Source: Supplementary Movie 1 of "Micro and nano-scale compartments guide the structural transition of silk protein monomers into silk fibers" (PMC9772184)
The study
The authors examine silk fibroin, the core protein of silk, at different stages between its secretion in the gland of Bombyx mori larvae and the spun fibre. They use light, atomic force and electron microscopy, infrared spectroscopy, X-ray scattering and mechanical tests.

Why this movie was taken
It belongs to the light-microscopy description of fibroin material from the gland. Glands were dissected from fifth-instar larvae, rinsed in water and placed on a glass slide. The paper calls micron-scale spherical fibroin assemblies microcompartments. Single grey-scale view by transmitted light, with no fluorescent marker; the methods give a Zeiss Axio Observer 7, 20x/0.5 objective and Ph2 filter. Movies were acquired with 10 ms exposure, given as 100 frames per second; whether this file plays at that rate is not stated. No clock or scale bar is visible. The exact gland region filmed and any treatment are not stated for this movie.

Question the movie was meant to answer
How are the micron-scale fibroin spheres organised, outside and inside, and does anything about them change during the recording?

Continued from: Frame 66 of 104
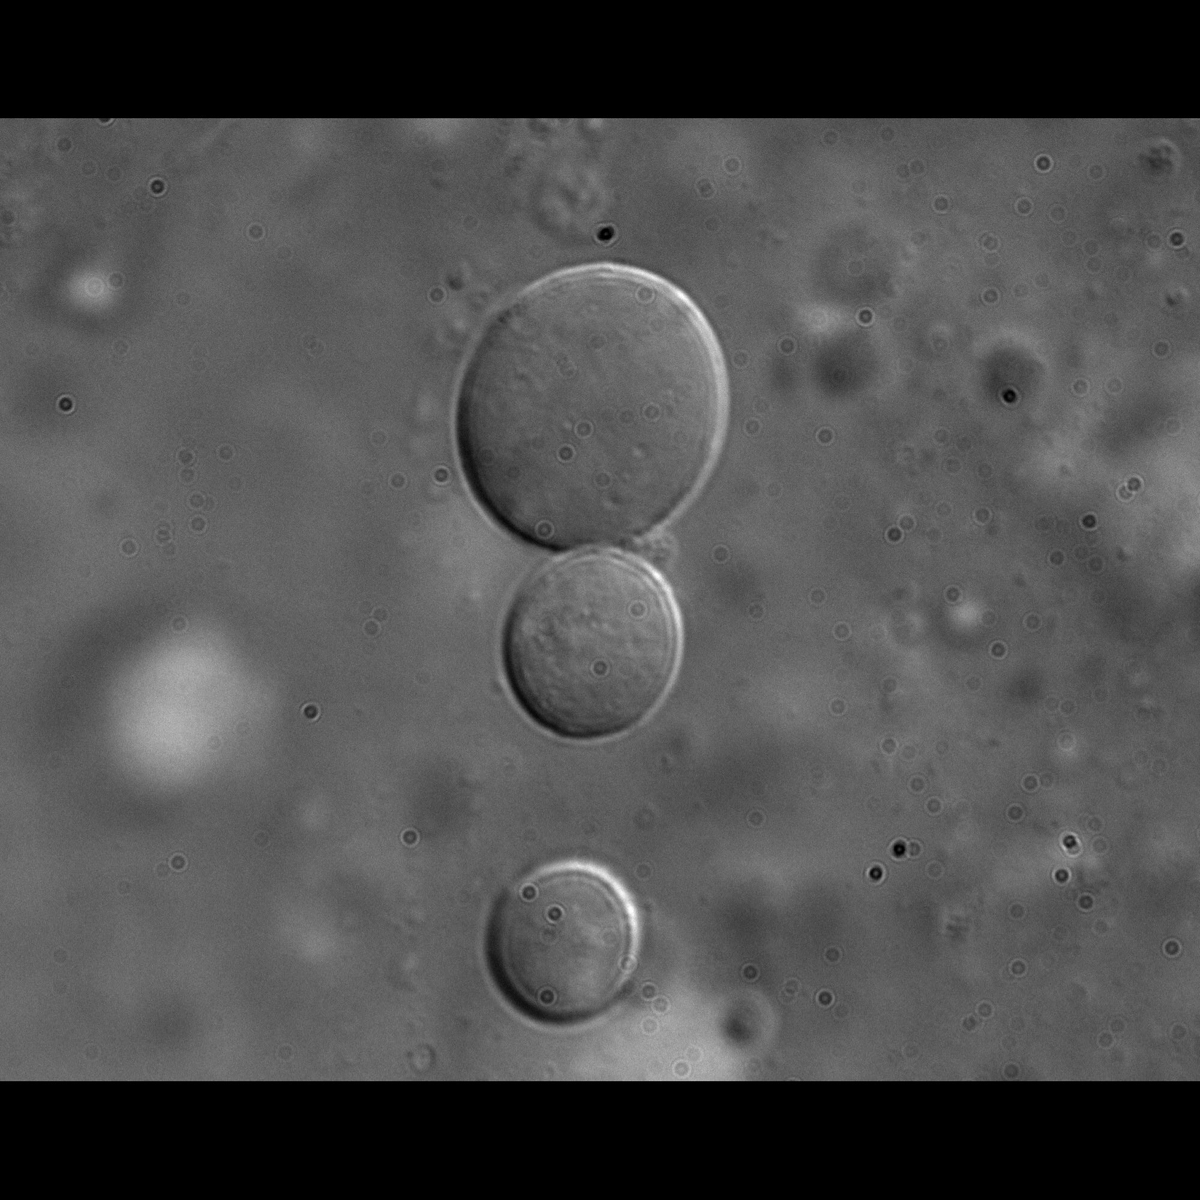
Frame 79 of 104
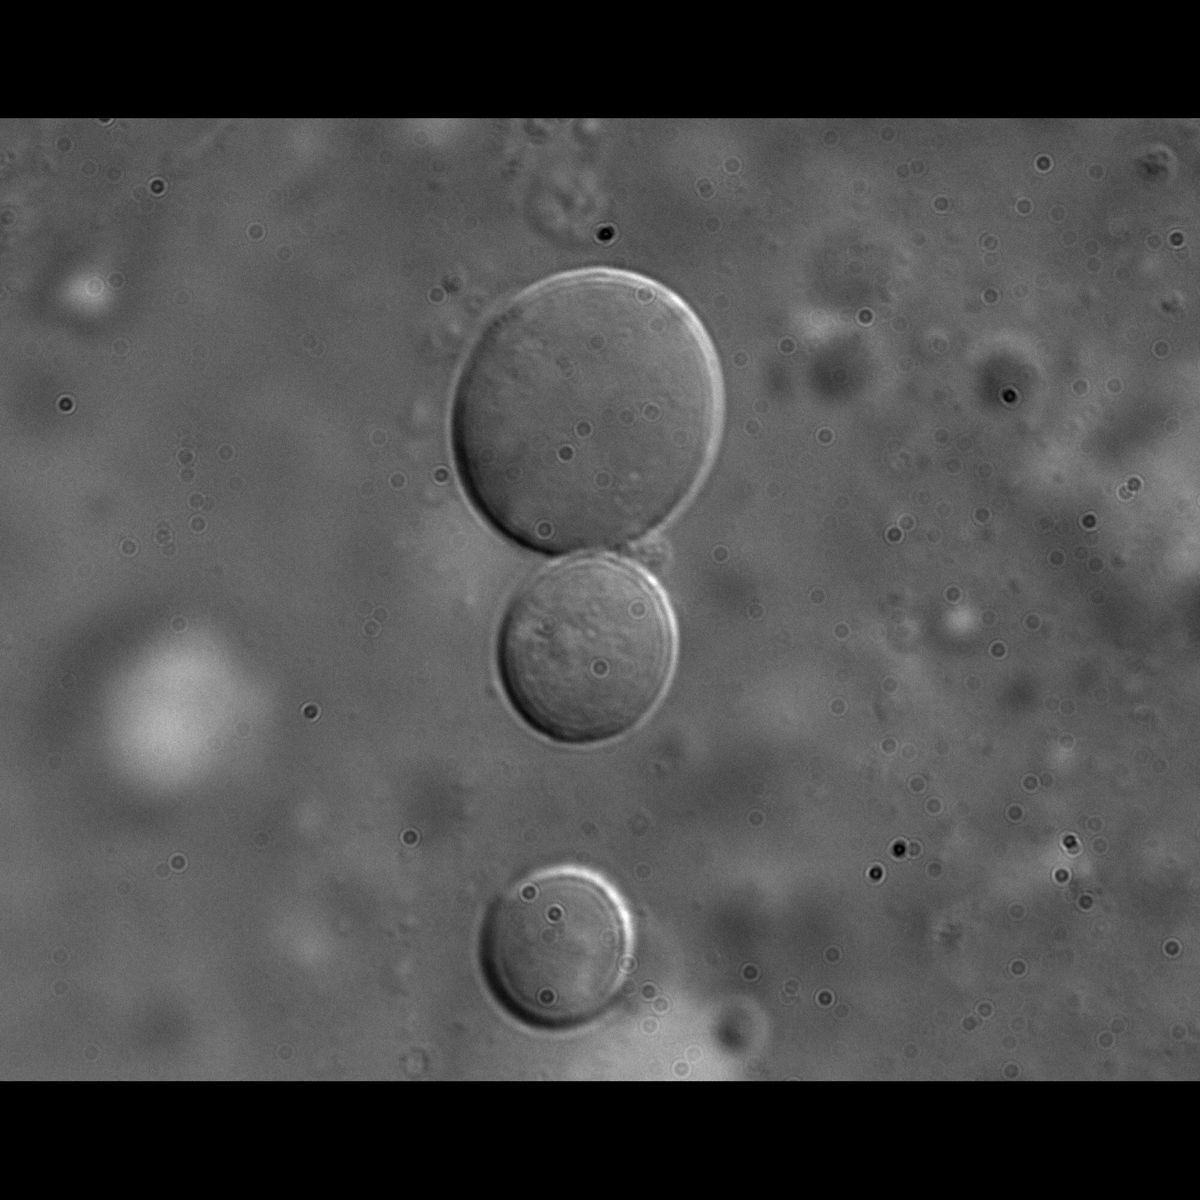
The microcompartments keep their contents separate as well as their shapes. The smaller member of the touching pair stays densely granular, while its larger neighbour loses several specks from view and looks almost smooth, keeping a few on the contact-debris side. That contrast persists despite their contact, and no granule is seen crossing a rim, so material this coarse is not visibly exchanged; dissolved protein would be invisible here.

Inside the smaller one, granules regroup again, and some gather for a time near the rim opposite the debris. They overlap the fixed dirt mark there, which makes the gathering look coarser and more settled than it is, so chance crowding of mobile granules explains it without attachment.

The pair drifts on without measurable swelling or a widening neck. I leaned too hard on a surface layer earlier: at the acquisition rate this recording lasts only about a second, and a thin film of fluid still draining between the two could also delay fusion.

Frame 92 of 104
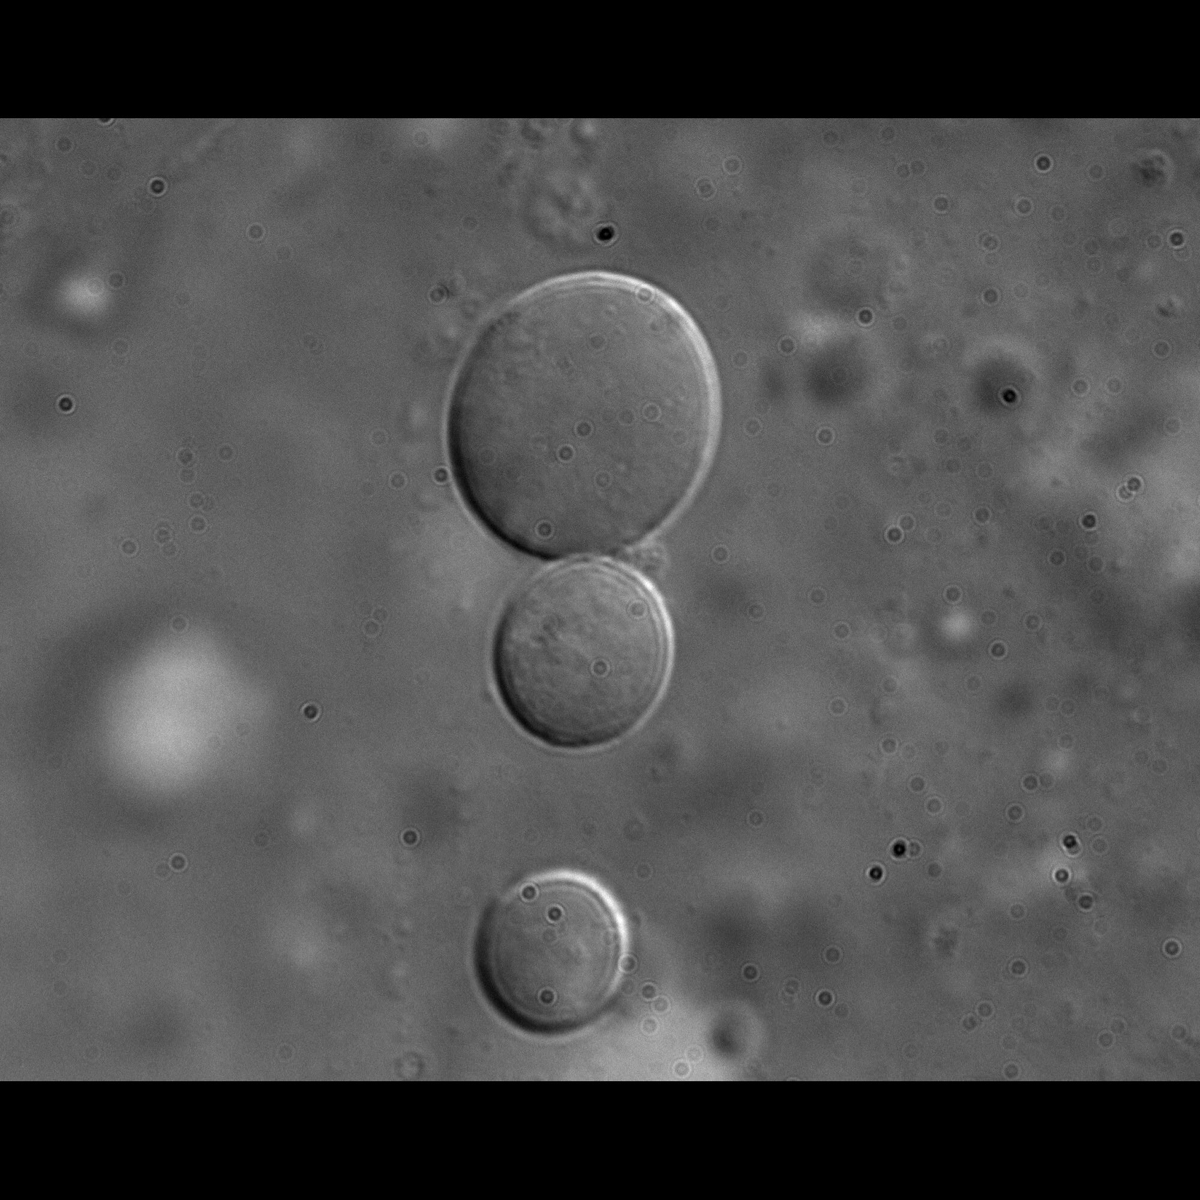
The microcompartments still hold mobile granules inside stable boundaries. In the smaller member of the touching pair, the granules across the middle regroup and give way to a finer texture. The coarse spot near the rim opposite the contact debris stays recognisable because it contains the fixed dirt mark, while the granules passing over it change its detail, so it does not show slower or attached contents.

The largest microcompartment remains much less granular than its neighbour, but its contents are moving too: faint specks regroup on the contact-debris side, and small rounded granules have come into view on the side away from the contact. The difference in granularity across the contact persists. All three drift slightly together, without measurable swelling or a widening neck.

Granule size and true playback rate are unknown, so the motion shows only that the fluid around the granules is far thinner than stored fibroin. It does not give a value for viscosity or protein concentration.

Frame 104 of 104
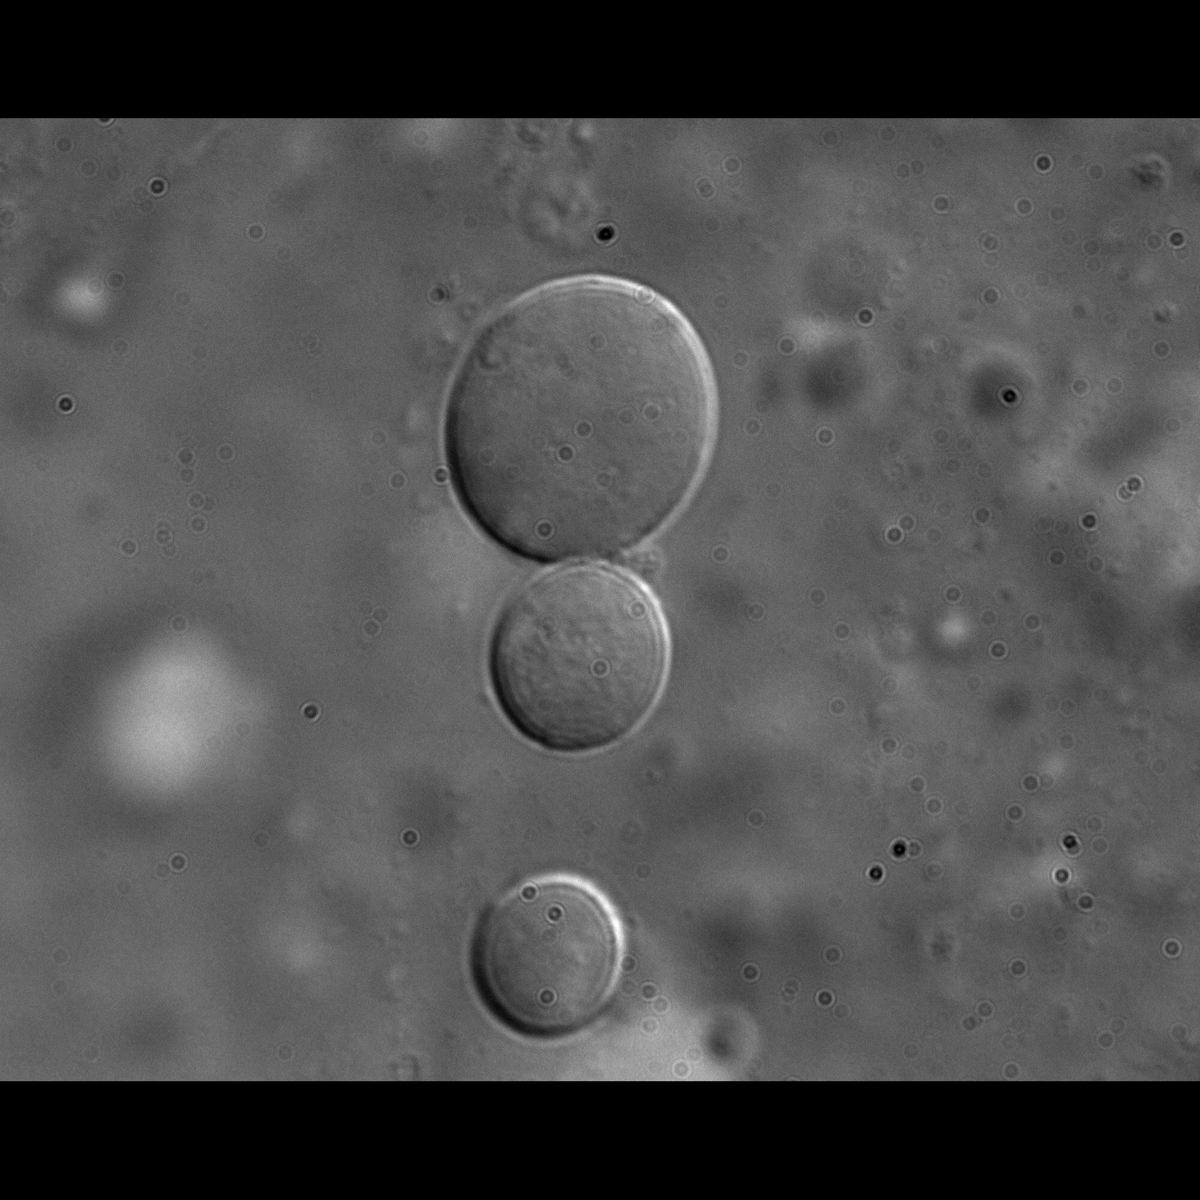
The microcompartments end the recording as they began, as closed, separate bodies with mobile contents. In the smaller member of the touching pair, the granules become more evenly spread; the small speck remaining near its rim is the fixed dirt mark.

The largest is less uniform than it seemed. From about frame 94 a small rounded body again becomes distinct just inside its rim, away from the contact and beside the row of granules on the boundary, in nearly the place where one was seen until about frame 23. It jiggles over a short distance without leaving. It is probably the same inclusion returning to the focal plane, kept close by crowding or weak attachment at the boundary, but a second body, or one on the surface above or below, could look the same.

All three drift together, now at less than half their initial speed, without measurable swelling, and the pair's boundary persists. The movie therefore supports fluid, heterogeneous interiors within stable boundaries. It shows neither fusion nor visible conversion to fibre, and cannot establish whether a protein shell, interfacial tension or simply too little time keeps the pair apart.

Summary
Silkworm gland cells secrete fibroin into the lumen, where other work shows it is stored concentrated and soluble before acid, ions and flow help convert it into β-sheet-rich fibre. Here, three microcompartments released from a gland remained closed bodies with smooth rims from frame 1 to 104. That is about one second if the file keeps the acquisition rate, which is not stated. Their contents were mobile: in both members of the touching pair, the granule pattern was largely replaced within about ten frames, without a common direction. Thermal jostling in a fluid far thinner than stored fibroin probably explains this. A row of granules on the largest one's rim stayed in place throughout. Beside it, a small rounded body was visible until about frame 23, left view, and was seen again at nearly the same place from about frame 94. A coarse spot near the smaller one's rim was largely a fixed dirt mark, not tethered material. The fluid carried all three the same way, slowing to less than half the initial speed. Their apparent radii stayed within 1%, and none fused or formed fibre.

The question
The movie answers partly. Outside, each microcompartment is a discrete, rounded body with a closed boundary, and the touching pair keeps that boundary in frames 1, 27, 53, 79 and 104. Inside, the contents are heterogeneous and rearrange, most clearly in the smaller member of the pair across frames 27, 53, 79 and 104; the largest looks smoother but is also mobile. So the position and internal pattern change, but size and outline do not. The paper's movie caption speaks of colloidosomal compartments forming, meaning bodies bounded by colloidal particles. No compartment forms in view, and the rim granules of the largest fit that idea without showing a complete shell. The movie cannot identify the material in the granules, the inside or the boundary. The inner line may be optical, so a shell is unproven, and the short recording cannot exclude slow fusion.

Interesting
1. The touching neighbours differ in visible granularity throughout. Granulation in native microcompartments has been linked to early fibroin self-assembly (PMC10324394), so they could be at different assembly stages, hold different concentrations or come from different gland regions. I am fairly sure of the contrast, less of its cause, since focal depth could contribute. Raman or infrared mapping of single microcompartments, with focal stacks, would test it.

2. The largest looks slightly ovoid, although simple interfacial tension should round a free drop. The separate one, which touches no neighbour, looks lengthened by a similar few per cent along nearly the same direction, so adhesion alone need not explain it. An elastic surface or compression by the slide could hold the shape, but oblique shading also shifts the apparent edge, so confidence is low. Micropipette aspiration, with and without contact, would separate these.

3. The rounded body in the largest is seen early and again late at nearly the same site, next to granules that stay on the rim (compare frames 14, 53 and 104). The boundary may hold or crowd material while the rest of the interior mixes. I am sure of the recurrence, less that it is one body. Fast focal stacks with a protein stain would test it. The separate microcompartment's larger drift follows a slight rotation of the whole field, so it gives no evidence that the pair is glued together.

